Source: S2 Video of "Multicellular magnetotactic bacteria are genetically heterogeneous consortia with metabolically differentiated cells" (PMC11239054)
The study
The authors collect multicellular magnetotactic bacteria (MMB) from sulfidic sediment of a tidal pool in Little Sippewissett Salt Marsh (Massachusetts, USA) and examine their genomes, physiology and activity. They are uncultured. Each MMB is a consortium of about 15 to 86 flagellated cells in a single layer around an acellular centre, 3 to 12 µm across in total. The cells contain magnetosomes, organelles holding magnetic iron minerals.

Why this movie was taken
To show live MMB in a magnetic field; the authors use a magnet to enrich them from sediment. The view is a single panel at the edge of a hanging water droplet. A magnetic stir bar lies out of frame and is turned during the recording; the times of the turns are not given. No stain or fluorescent marker is mentioned; the image looks like plain transmitted light. Playback is at original speed; frame interval and scale are not given, and no clock or scale bar is visible in the frames supplied. The dark elongated object at the edge is not identified.

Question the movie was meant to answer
How, if at all, do the consortia respond over time to changes in the magnetic field?

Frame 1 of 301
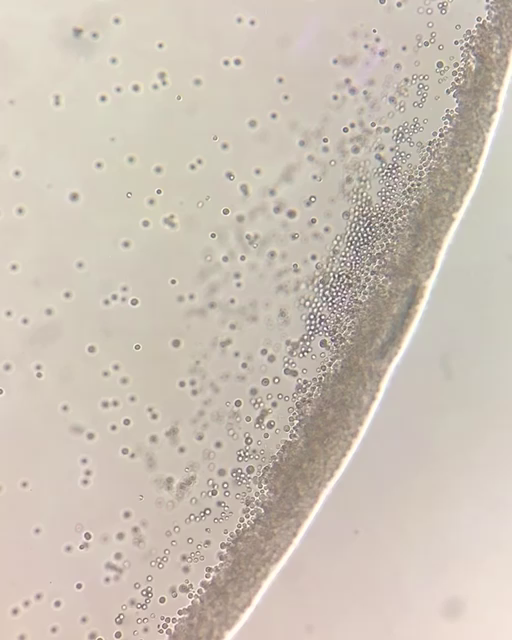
Each round body in this droplet is probably one consortium: a hollow, single-layered ball of flagellated bacteria that moves as a unit, with individual cells too small to resolve here. Its magnetosomes hold chains of magnetic iron minerals. In magnetotactic bacteria generally, such chains act as a compass needle: the field exerts a torque that turns the body, while flagella supply the thrust, so it swims along field lines rather than being hauled by the magnet. For that to work in a consortium, the cells' magnetic moments must add up and their flagella must beat in concert. In sediment this probably helps them find their preferred depth along oxygen and sulfide gradients. Turning the stir bar tests whether the population redirects its swimming when the field direction changes.

At the start the population is strongly polarised. Consortia are packed many deep against the air–water interface, where the layer is too dense to separate individuals; behind it lies a looser fringe, and only scattered bodies remain in the open water. This is what swimmers sharing one field-set heading would produce when the meniscus blocks them. A single frame cannot show motion, however, so attraction to oxygen at the edge, passive magnetic pull or capillary flow remain possible.

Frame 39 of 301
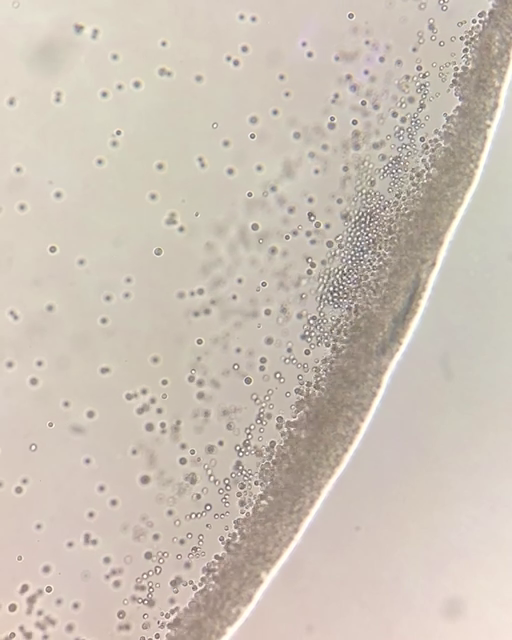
The consortia hold their position against the air–water interface, with no mass departure, so the field probably still points toward this edge. The dense bank keeps its thickness, and the loose patch at its inner margin stays packed while regrouping slightly. In the open water about a third of the bodies swim, nearly all along one shared axis that runs across the edge: roughly 70% of them head for the bank and the rest come away from it. Magnetic alignment plus individual reversals would give such two-way traffic. In related consortia at the edge of a hanging drop in a strong field, colonies repeatedly jump away from the interface and return, and oxygen drives these jumps (PMC11480751). The bank is therefore probably fed and drained at once.

Between about frames 22 and 30 the shared axis swings by roughly 20° and the swimmers stay aligned with it, so the field direction has probably begun to change. A small group also gathers in the open water near the lower end of the bank.

The other open-water bodies stay put; their slight common shift along the edge is the view moving, because the dark object at the edge shifts too, so it is no sign of a current. They may be weakly motile, held at a surface, or not consortia at all, so my first note was too broad in treating every round body as one.

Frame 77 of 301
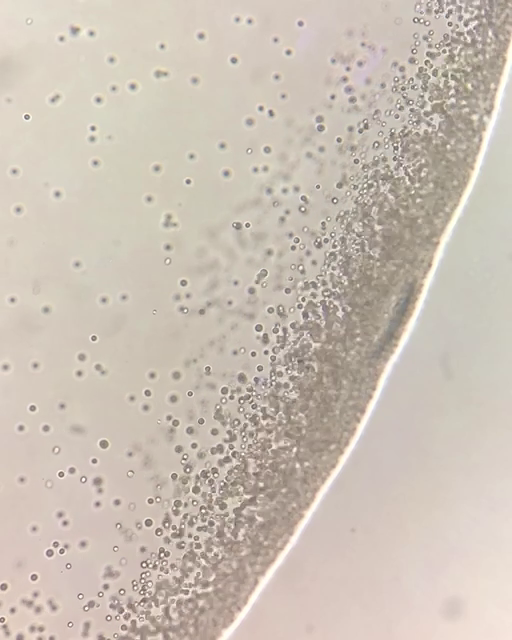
The consortia lose their shared heading and the bank begins to come apart. From about frame 40 the open-water swimmers no longer keep to one axis. Their paths curve, cross and sometimes loop, and by frames 49–72 about a quarter of those followed turn through more than a right angle within a dozen frames. Only some 60% of swimmers head inward, so this looks like release and dispersal rather than a turn to one new heading. A weakened or still-moving field probably causes it, as the stir bar is handled. In consortia from this same marsh, swimming loses its directional bias as the field approaches zero (PMC12440351); the curving here suggests a field that is also changing direction.

The bank loosens from about frame 45 to 52, first and most strongly along its lower half and then along its full length. By frame 77 it is roughly twice as wide there, its inner part has opened into separate bodies, and the packed patch behind its middle has dissolved into it. The layer touching the meniscus stays crowded; perhaps the outer consortia can leave only as those ahead make room.

Farther out, about half of the bodies hold still while swimmers pass among them, which argues against bulk or capillary flow. The time of the turn is not recorded, so oxygen-driven reversals could contribute, but they would keep swimmers on one axis.

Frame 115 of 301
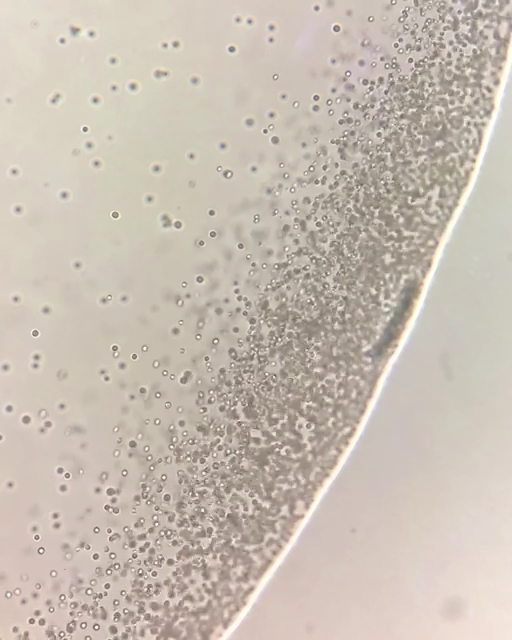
The consortia regain a shared heading, now pointing away from the interface, while the bank keeps opening. At first their paths still curve and cross ahead of the bank, with about 70% of swimmers going inward. From about frame 95 more and more of them bend onto one inward course, and by frame 115 well over 90% follow it. Swimmers already moving freely change course as the bank's own members do, so this is reorientation and not just crowd release. A restored or newly turned field acting on their magnetosome chains would do this; simple dispersal would leave headings mixed.

Release also reaches the layer against the meniscus, where clear gaps open from about frame 102. Looseness has thus spread from the inner margin back to the edge, which supports my guess that the outermost consortia must wait for those ahead to make room. The bank is stretching rather than moving off as a block, since no empty strip has opened along the meniscus. Staggered release, unequal speeds and the earlier scatter of headings probably all contribute.

Many open-water bodies still hold their places, again arguing against bulk flow. The blurred bodies ahead of the front have been there since the start, probably at another depth.

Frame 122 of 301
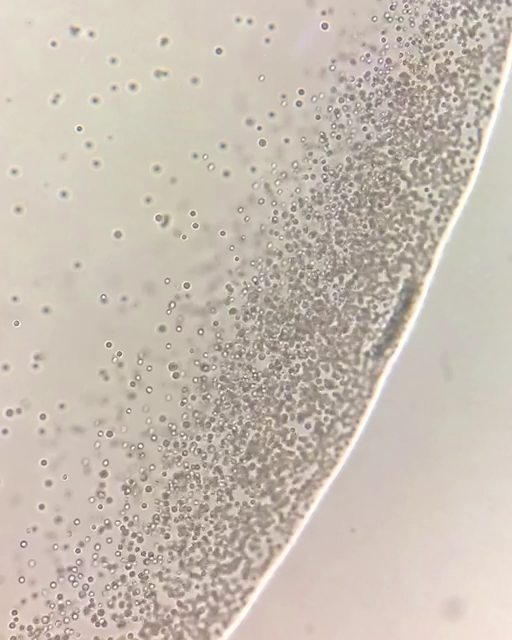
The consortia complete their alignment and now swim as a population with one heading. Nearly all of those that can be followed, at the front and in the open water beyond, move inward along roughly parallel paths away from the meniscus, and strong turns have almost ceased. They cover unequal distances, the fastest going about twice as far as the slowest. Neighbouring blurred bodies hardly shift, so the water itself is not carrying them. This agrees with flagella driving each consortium along a common, field-set axis, with speed varying among individuals. At least one focused body curves off roughly along the edge, so alignment is not universal; weaker magnetism or a local surface could explain that.

At the rear, the layer against the meniscus thins further, most clearly toward its upper end, where separate bodies and open gaps replace the crowded sheet. Many consortia still touch the interface elsewhere, so departure remains staggered. A spontaneous reversal is still not excluded, but reversals alone would not have scattered headings over many directions and then drawn them onto one.

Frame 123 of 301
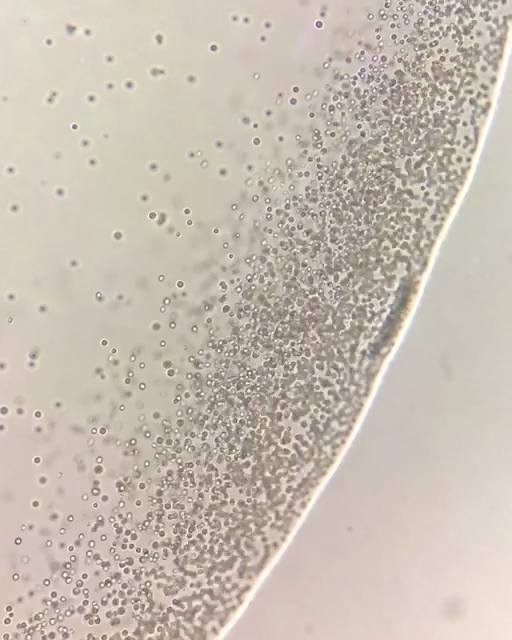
The consortia carry on with their inward departure, and this single-frame step shows no new turn, reversal or general acceleration. Nearly every body shifts the same way, but most of that is the view itself moving, because the meniscus and the dark object at the edge shift too. Blurred bodies in the open water move little more than this, so they still give no sign of a current.

What remains is a small extra advance by many sharply focused consortia at the front and beyond it, on roughly parallel inward paths. Steady flagellar swimming along a shared, probably field-set heading would produce this. One focused body in the open water barely changes place and so slips slightly toward the edge relative to its neighbours; it may be swimming on a different heading.

The bank keeps the same pattern of clumps and gaps, and the layer at the meniscus is no clearer, so release is gradual at this timescale.

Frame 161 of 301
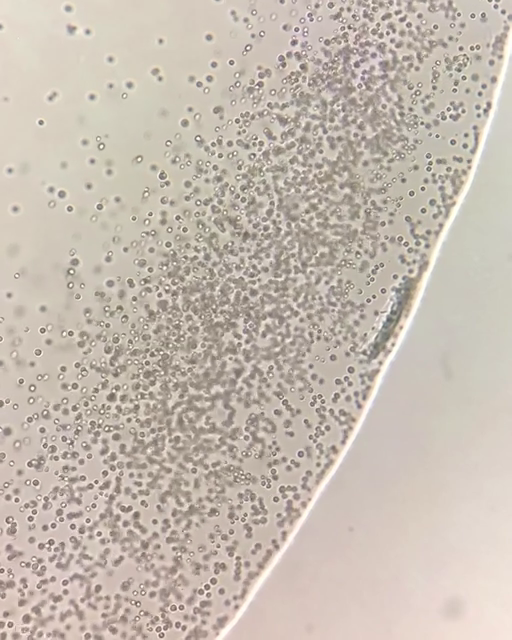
The consortia now leave the interface as a population, which is the cleared-edge result I said would favour a shared, field-set heading over dispersal. From about frame 130 a sparse strip opens behind the bank, first toward its upper end, and by frame 161 it runs along most of the meniscus. The dense band has shifted inward with its front and rear advancing together, though its lower part is looser.

Their common heading also swings while they travel, by about 20° up to frame 137 and then about 30° back by frame 158. Front, middle and rear turn at the same time and stay tightly aligned, while the stationary bodies among them do not move. A signal that reaches every swimmer at once fits this, so the field axis is probably still being adjusted; a current would move the stationary bodies too, and spontaneous reversals would not bend all paths alike.

Passive magnetic pull is also unlikely: turning a magnet in place can reverse a swimmer's heading, but a gradient would still draw it toward the magnet. That assumes the stir bar was not moved to the other side.

Stragglers remain singly and in small groups along the edge and beside the dark object. They are probably slow, late to turn or stuck to a surface.

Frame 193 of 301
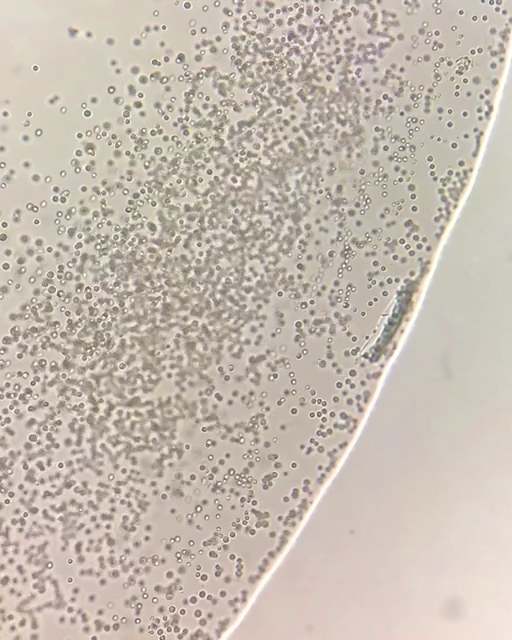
The consortia keep swimming inward, and their shared heading now stays fixed to within a few degrees, so the field has probably settled. The band advances steadily, roughly perpendicular to the meniscus, and its leading members now spread through formerly open water and, in the lower half, out of view. Its rear retreats as well, widening the sparse strip behind it. Persistent flagellar thrust along a constant field axis would produce this, and such sustained travel further weakens a spontaneous reversal, which in related multicellular bacteria is usually a brief excursion.

The swimmers sort themselves by speed: those at the front go about twice as fast as those at the rear, so the band stretches although nearly all share one heading. A small cluster that lay behind the lower part of the band stays in place as the swimmers draw away, so a current is not carrying them even here. Its members, like those still lining the meniscus, are probably stuck or non-motile. Many bodies in the dense core lie out of focus while leaders stay sharp, so the swimmers probably occupy several depths as they cross the droplet.

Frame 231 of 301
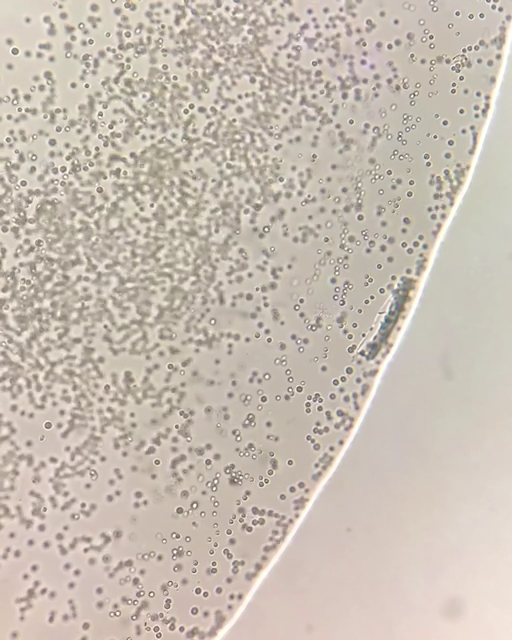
The consortia keep swimming inward on the same heading, with no turn and no slowing of those that can be followed, so the field direction has probably stayed fixed. The band's rear draws still further from the meniscus, leaders reach the last open water at the upper inner corner, and the lower part thins as more members leave the view than arrive. The swimmers in view are slower on average than before, as expected when the fastest leave first. A transient reversal becomes less likely the longer this travel lasts.

The dense core becomes increasingly blurred while bodies at the meniscus stay sharp, so the focal plane has not simply moved. Swimmers are probably travelling at another depth, either along tilted field lines or because a hanging droplet deepens toward its centre; the sharp leaders leaving view would add to the effect.

Most bodies lining the meniscus, and the small clusters and strings in the strip behind the band, hardly move. A few, however, sit still for 20 frames or more and then swim off inward, including some beside the meniscus. So this fraction is mixed: some consortia are only temporarily held, probably at a surface or by neighbours, or late to start, while the rest may be stuck or non-motile.

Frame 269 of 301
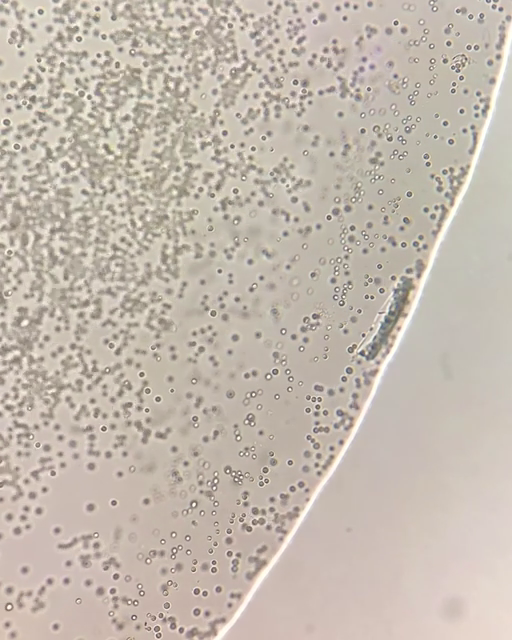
The consortia keep swimming inward on the same heading, with no turn or collective reversal, so the field direction has probably stayed fixed. The rear of the band withdraws steadily, and the last open water in the upper inner corner fills. The lower part clears as swimmers leave the view and few replace them. Behind the main rear, scattered consortia still trail inward, as expected from unequal swimming speeds.

More than 95% of the movement of the swimmers that can be followed lies within 30° of one direction, and only rare individuals go the opposite way. Magnetic torque holding headings near one axis explains this better than random reorientation. The core stays crowded and its rear remains fairly distinct, although the exit of the front hides how far the band has stretched.

Most clusters and bodies along the meniscus and in the strip behind the band remain almost where they were, and blurred groups exposed as the swimmers clear the lower inner region shift only slightly. A weakly motile, non-motile or stuck fraction at several depths is therefore probable, but individual bodies still detach after long rests and join the inward traffic. The frames cannot show whether those that never move are consortia.

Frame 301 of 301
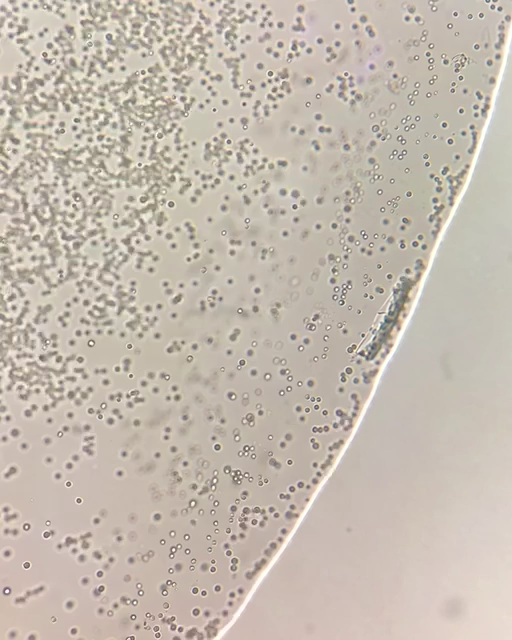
The consortia keep swimming inward to the end of the recording, with no turn or return toward the meniscus. The band's rear withdraws further, most clearly along its lower half, while most bodies along the interface and in the strip behind hold their places. That contrast still favours flagellar thrust over a current.

The rear also becomes more ragged: clear bays open in it from about frame 285, gaps appear inside the core, and loose groups trail behind. Unequal swimming speeds are the main probable cause, since the fastest tenth of swimmers go more than twice as fast as the slowest tenth while nearly all hold one heading. Rests at surfaces before departure probably add trailing groups.

Overall, the movie shows three collective states: two-way swimming along one axis with most consortia held at the edge, loss of the shared heading as the bank loosens, and realignment into sustained inward travel. Magnetic torque setting the heading while coordinated flagella drive each consortium explains the sequence best. The changes of heading can be dated from the swimmers themselves, but the turns of the bar are not recorded and no return swim is seen, so the link to the magnet remains inferred.

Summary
Each consortium is a hollow ball of flagellated bacteria that moves as a unit. In magnetotactic bacteria generally, magnetosomes act as a compass that sets heading while flagella supply thrust. At first most consortia are packed against the air–water interface, where the meniscus probably blocks them. In the open water the swimmers share one axis across the edge, about 70% heading for it and the rest coming away. This axis swings roughly 20° between frames 22 and 30. From about frame 40 the shared heading is lost: paths curve, cross and loop, and the bank loosens from its inner margin. Between about frames 95 and 120 the swimmers realign on one inward course, and gaps reach the meniscus from about frame 102, as if the outermost consortia must wait for those ahead. The common heading swings by 20–30° and back between frames 126 and 158, in front and rear alike, and then stays fixed. A sparse strip opens behind the band from about frame 130, and the band crosses the droplet until frame 301, stretching because its front swims about twice as fast as its rear. Stationary bodies among the swimmers show that no current carries them.

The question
The movie answers largely, though causation is inferred. The consortia respond collectively: they pass from alignment on an axis across the edge (frames 1–39), through disorder (about 40–95), to alignment away from it (complete by about 120), and later shift course together (126–158). A directional signal reaching all swimmers at once explains this best, and magnetic torque is the obvious candidate. In consortia from the same marsh, individuals turn to align with an applied field and lose direction as it vanishes (PMC12440351). Oxygen-driven jumps from a drop's edge, known in related consortia in a strong field (PMC11480751), probably explain the early two-way traffic but not the loss and recovery of one heading. Passive pull is unlikely if the bar was turned in place. Because the bar is out of frame and its turns are untimed, the swimmers' changes of heading can be dated but response delay cannot; nor can true swimming speed without a time base and scale. No control with an unturned magnet is shown.

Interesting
1. A minority stays behind along the meniscus and in the strip (frames 231–301). Most of these bodies barely move, but some rest for 20 frames or more and then swim off inward, so at least part of the fraction is motile and only temporarily held. The rest could be stuck, non-motile or weakly magnetic, or not consortia at all. Tracking through repeated turns, then staining flagella and imaging magnetosomes, would separate these possibilities.

2. Before the turn swimmers travel both ways along one axis, yet after it nearly all travel one way, and no opposing band reaches the edge. Shared magnetic polarity with reversals mainly near the oxygenated edge would explain both, but magnetic enrichment could have selected one polarity, and opposite swimmers may lie out of view. I am moderately confident. Imaging both edges with unenriched samples, and a droplet sealed from oxygen, would test it.

3. Consortia in the travelling band often appear in clumps and short strings (frames 231 and 301). Magnetic or hydrodynamic attraction, or adhesion, could cause this, but overlap between depths could mimic it. My confidence is low. Three-dimensional tracking at different densities and field strengths, including field off, would show whether neighbours truly associate.

